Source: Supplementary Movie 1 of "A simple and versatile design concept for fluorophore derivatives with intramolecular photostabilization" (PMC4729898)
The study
The authors use unnatural amino acids as a scaffold to join a dye, a small chemical group intended to act on the dye's reactive dark states, and a biomolecule such as DNA or protein. They compare the resulting conjugates with the parent dyes.

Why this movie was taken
It is part of the single-molecule characterisation of the carbopyronine dye ATTO647N. There are no cells. Left panel: ATTO647N; right panel: NPA-ATTO647N, the same dye linked to nitrophenylalanine (NPA). Per the methods, dyes are on 40-mer double-stranded DNA fixed to streptavidin-coated glass, in PBS with oxygen removed enzymatically, and imaged by TIRF with continuous 640 nm excitation (about 50 W/cm²) and 100 ms integration. Grey level is dye fluorescence; the spots are single immobilised dye molecules. The printed clock runs from 00:00 to 01:59, read as min:s (1200 frames at 100 ms would be 2 min). Scale bar 2 µm.

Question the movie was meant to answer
How do the number, brightness and steadiness of the fluorescent spots behave over time under continuous illumination, and do the two dyes differ?

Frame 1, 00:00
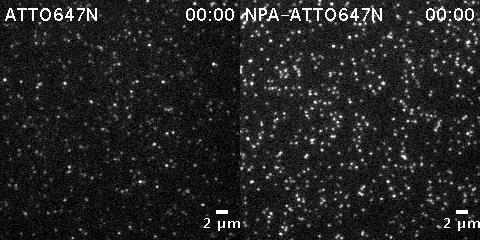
Each spot is a single carbopyronine dye on a short DNA duplex, held to the glass by streptavidin so that one molecule can be followed in place. Under 640 nm light the dye cycles between ground and excited singlet states, emitting photons, but occasionally crosses into a triplet state. Oxygen would normally quench that triplet; here it has been removed, which limits oxidative damage but is known to leave dyes in long-lived triplet and radical dark states, seen as blinking. In NPA-ATTO647N, the attached nitrophenyl group probably acts as an intramolecular electron acceptor, emptying the triplet by oxidation, with the resulting radical then returning to the ground state. The movie tests whether this keeps dyes emitting steadily and delays bleaching.

At the start, both populations are emitting as discrete, diffraction-limited spots. The NPA conjugates are more numerous and mostly brighter, while many parent dyes barely rise above background. Dark intervals shorter than the 100 ms integration would dim the parent dye this way, and longer ones would hide molecules altogether. Yet unequal surface density, illumination or display scaling could also contribute, and a few merged spots are probably close neighbours. One frame cannot reveal blinking or bleaching, so the later behaviour of individual molecules is the real test.

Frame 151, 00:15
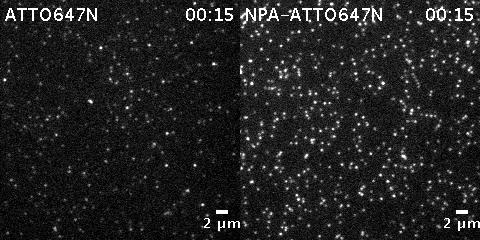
The parent dyes are switching between emitting and dark states, often in a fraction of a second, while most NPA conjugates emit steadily. One parent molecule near the top of the field emits only weak, ragged flashes until 3.6 s, is bright until about 7 s, flickers weakly again for nearly 8 s and is bright once more at the same site by 15 s. Its dim phase stays above empty background, so it is probably not one unbroken dark state. The dye may be entering dark states again and again, emitting for only a small part of each exposure, although an unresolved dim neighbour could look alike. ATTO647N on DNA without photostabilisers, although with oxygen present, is known to pause for roughly 100 to 300 ms at a time, and its dark states have been ascribed to radical ions (PMC13195644).

Averaged over the opening 2 s, both fields hold about 350 resolvable emitting sites. Unequal surface density is therefore an unlikely main reason for the parent's sparse look; most parent dyes are present but dim. By 15 s about a quarter of the parent sites first lit have fallen to background, against about one NPA conjugate in twenty. This fits the nitrophenyl group rapidly emptying the dark states, although fluorescence alone cannot identify the electron-transfer step.

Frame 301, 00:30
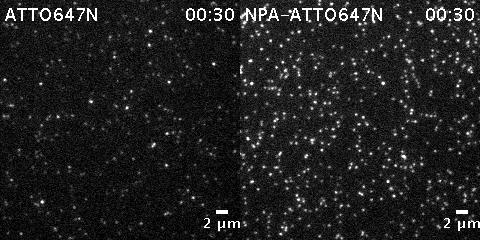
The parent dyes continue to exchange between emitting and dark states, and most pauses are brief. The molecule near the top of the field emits with short gaps until about 20.5 s, then drops to weak flickering until 30 s. Because it still flashes above background, it has probably not bleached. Another site, giving only isolated weak flashes until 16 s, turns steadily bright within about half a second and stays so. Those earlier flashes argue against late binding of DNA; more likely a dye left a phase of frequent dark-state entry, perhaps after a change in its surroundings, though an unresolved second dye is possible. A third, left of the centre, falls to about half brightness and recovers between successive samples 0.2 s apart, as it does at 20 s, so its apparent slow dimming is really fast flicker. A few parent molecules hold steady, so individual dyes differ widely.

Most NPA conjugates keep emitting at their original sites. About 11% have been lost by 30 s, while the survivors are as bright as at the start. Loss therefore happens molecule by molecule, as expected for bleaching or a long dark state, rather than by gradual dimming of each dye. The steadiness of the rest continues to fit rapid dark-state recovery.

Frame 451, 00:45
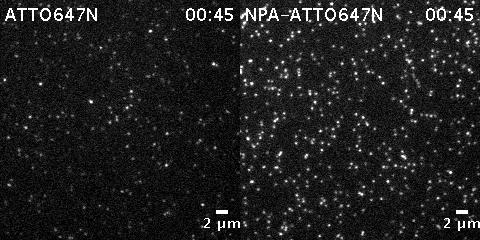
The parent dyes are still passing repeatedly in and out of dark states. The molecule near the top of the field that had sunk to weak flickering returns to full brightness from 30.6 to about 32.5 s, which shows that the earlier loss was reversible if this is one dye. It flashes again at 36 s, and from 42 s emits raggedly at about half that brightness, as would happen if it spent part of each exposure dark. A dye nearby switches on at 32 s, lasts about 7 s with brief dips and stops abruptly at 39 s. Two others, close to the middle, emit throughout, which probably reflects chance entry into dark states or different local surroundings. Across the field the fluctuations of different dyes are uncorrelated, so they arise in the individual molecules and not from a shared change in illumination or encoding.

Most NPA conjugates keep emitting at the same sites with unchanged brightness, and about 17% have been lost by 45 s. That continues to favour rapid intramolecular recovery over a mere difference in density, with slow bleaching beneath it.

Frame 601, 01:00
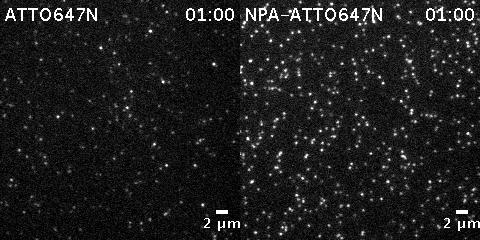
The parent dyes are still cycling through dark states after a minute of excitation, so many losses remain reversible. The emitter left of the centre flickers rapidly but stays lit until about 54 s. It then makes a series of deep pauses until 57 s, emits strongly until nearly 60 s and pauses again for about a second. Near the centre, an otherwise steady dye drops to half brightness for about 1.5 s from 48 s, then goes fully dark for about 1 s at 52 s and again at 59 s, each time returning to its earlier level. Its close neighbour emits throughout, as expected if each dye enters dark states at random. Much longer silences also occur: a site near the left edge, dark from about 20 s, resumes flickering at 57 s, unless a second dye lies there.

Most NPA conjugates keep their sites at undiminished brightness, while about a fifth have gone. They usually go in a single step, as single-molecule bleaching would appear, but not every loss is final. One conjugate flickers from 46 s, is dark from 48 to 52 s, and then emits steadily again. The nitrophenyl group therefore seems to make dark states rarer or shorter without abolishing them, though the movie does not show the mechanism directly.

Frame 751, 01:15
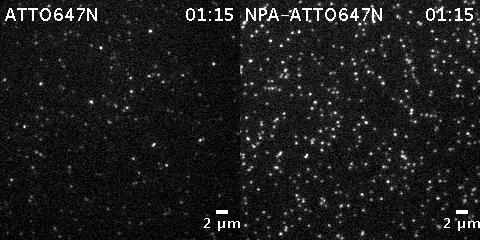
The parent dyes are still exchanging between emitting and dark states, but the character of each dye's emission changes with time. The molecule near the top of the field, which had flickered for much of the first minute, emits brightly and almost without a break from 60 to 75 s. The emitter left of the centre recovers by 61.2 s and is brighter than in its earlier flickering runs, with only a few pauses of well under a second, including one at 68 s. Such long bright runs suggest that the chance of entering a triplet or radical state can itself fall for many seconds, perhaps through a change in the dye's surroundings or conformation, although two dyes may share either site. Farther left, another dye flickers from sample to sample throughout, so its apparent losses and returns are short and frequent. A neighbour lit until 65 s drops to weak flashes and is silent from about 68 s, either bleached or in a longer dark state.

Most NPA conjugates remain at their sites without dimming, and just under a quarter have now been lost. Gradual bleaching probably explains much of this, and the steadiness of the rest still favours fast nitrophenyl-assisted recovery.

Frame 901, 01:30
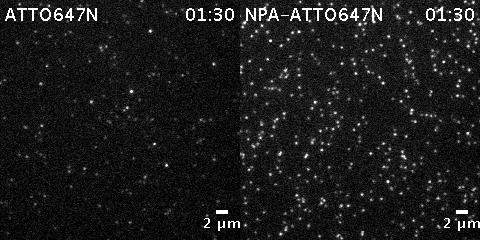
The parent dyes are still entering and leaving dark states at 90 s. This view shows fewer bright molecules than that at 75 s, but averaged over a few seconds the number has hardly changed, so the dip is mostly momentary blinking. Near the top of the field, the dye that had been steady since 60 s begins to flicker at part brightness at 75 s, recovers fully from about 83 to 86 s and then fades to weak, ragged emission. The emitter left of the centre also returns to rapid flickering from 75 s, although it stays visible. The dye to its upper right brightens by about 40% in less than half a second at 78 s and stays brighter, with a few split-second dips. Its position does not shift, so the same dye may have changed its emission rate, perhaps with its surroundings, but an unresolved second dye almost on top of it would look similar.

Most NPA conjugates keep their sites and brightness, while about 28% have been lost. One that goes dark at 81 s is emitting again by 90 s, so some of the missing are in long dark states and the remaining losses probably reflect bleaching.

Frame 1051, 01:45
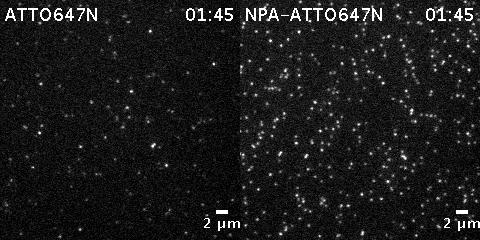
The parent dyes are still blinking after more than 100 s of excitation, mostly through short pauses. Right of and below the centre, one dye emits through most of the interval and drops for about half a second or less near 90, 93, 99 and 105 s, returning each time. Looks taken every few seconds can catch these drops and suggest long absences that did not occur. A dye in the upper left flickers between near-background and full brightness from one sample to the next. Near the centre, the lower of the two steady emitters goes dark for about 1.5 s from just before 101 s and recovers fully. Near the top of the field, the dye that had switched so often drops to true background at 97 s without returning by 105 s, probably bleached.

The emitter left of the centre becomes elongated at 97 and 100 s, then shrinks and dims, probably because a dye closer than the resolution limit flickers beside it. Below and right of the centre, another spot becomes a bright pair at about 104.5 s, when a silent partner turns on.

Most NPA conjugates still emit at their sites with unchanged brightness, and about 31% have been lost. Slow bleaching with suppressed blinking still fits, although a few may be in dark states.

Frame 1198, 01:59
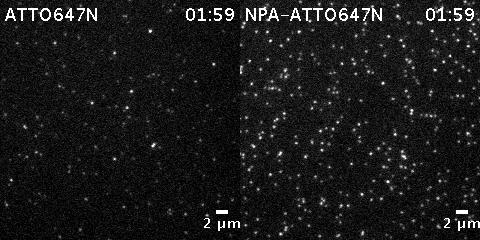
The parent dyes are still recovering from dark states at the end of two minutes of excitation, so bleaching alone cannot explain their sparse display. The lower of the two steady emitters near the centre goes dark just before 115 s and is fully bright again about 0.4 s later, while its neighbour stays lit. Right of and below them, an elongated emitter shrinks to one spot for a single 0.2 s sample at 112 s, probably because one of its two dyes paused. Left of the centre, another emitter is bright and elongated at 112 s, nearly lost just before 115 s, elongated again within a second and weaker by 117 s, which supports two neighbouring dyes there. About 62% of the parent sites detected at the start are no longer emitting, some bleached and some perhaps in long dark states.

About 63% of NPA conjugates still emit at their original sites, and the survivors are as bright as at the start. The field looks thinner because molecules have dropped out one by one. Persistent emission alongside slow attrition fits nitrophenyl-assisted dark-state recovery, which would suppress blinking without preventing bleaching. The movie cannot identify the electron-transfer step.

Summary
Each carbopyronine dye, held on DNA at the glass, cycles between ground and excited states under 640 nm light. It sometimes crosses into triplet or radical dark states, which are known to last longer without oxygen (PMC11974263). Over the first 2 s both fields hold about 350 resolvable emitting sites, but most parent ATTO647N dyes are dim and flickering while the NPA conjugates are bright and steady. Among the brighter parent dyes about two thirds of pauses last 0.4 s or less, and fewer than one in a hundred exceed 5 s. Even steady ones pause, for example for about 1 s at 52 s and 0.4 s at 115 s. Blinking therefore continues to the end, alongside probable bleaching.

NPA-ATTO647N molecules hold a recognisable constellation throughout. They are lost slowly, often in single steps, while survivors keep their brightness. The nitrophenyl group probably empties the triplet and lets the dye return to its ground state, but cannot prevent bleaching. A few NPA conjugates go dark for seconds and return, so it does not abolish long dark states either.

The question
The movie answers it well for steadiness and survival. At equal mean brightness, parent dyes fluctuate about two to four times as much from sample to sample. By the end about 62% of parent sites have stopped emitting, against about 37% of NPA sites. Summed spot fluorescence falls by about 62% and 42%. The parent loses about 12% every 15 s and NPA about 7%, both at a nearly constant fractional rate. The brightness difference comes largely from how steadily the dyes emit. Similar opening site counts make unequal surface density an unlikely main cause, and the similar grain at equal grey level suggests the same display scaling. Unequal illumination is not excluded. The result fits intramolecular dark-state recovery, but the movie does not show electron transfer, nor separate bleaching from very long dark states.

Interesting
First, a few parent dyes are unusually persistent. One in the upper right emits for the whole two minutes with only three split-second dips. This could reflect dye isomers, local DNA or surface contacts, or chance. I am confident of the persistence and unsure of the cause. Separated isomers and altered linkers would test it.

Second, parent sites switch between a dim, rapidly flickering mode and a bright, steady one lasting many seconds. One turns steady at 16 s and stays so; another is steady from 60 to 75 s and flickers again afterward. The dye's rate of entering dark states may change with its surroundings, or two dyes may share a site. I am confident of the switching and unsure of the cause. Following fluorescence lifetime and spectrum through a switch would separate these.

Third, the brightest steady parent dyes are at least as bright as most NPA conjugates, and brief flashes of typical parent dyes approach the NPA level. The nitrophenyl group may therefore act mainly on dark states with little quenching of the emitting singlet. My confidence is moderate, because the brightest spots may hold two dyes and illumination may differ. Fluorescence lifetimes and quantum yields would test it.

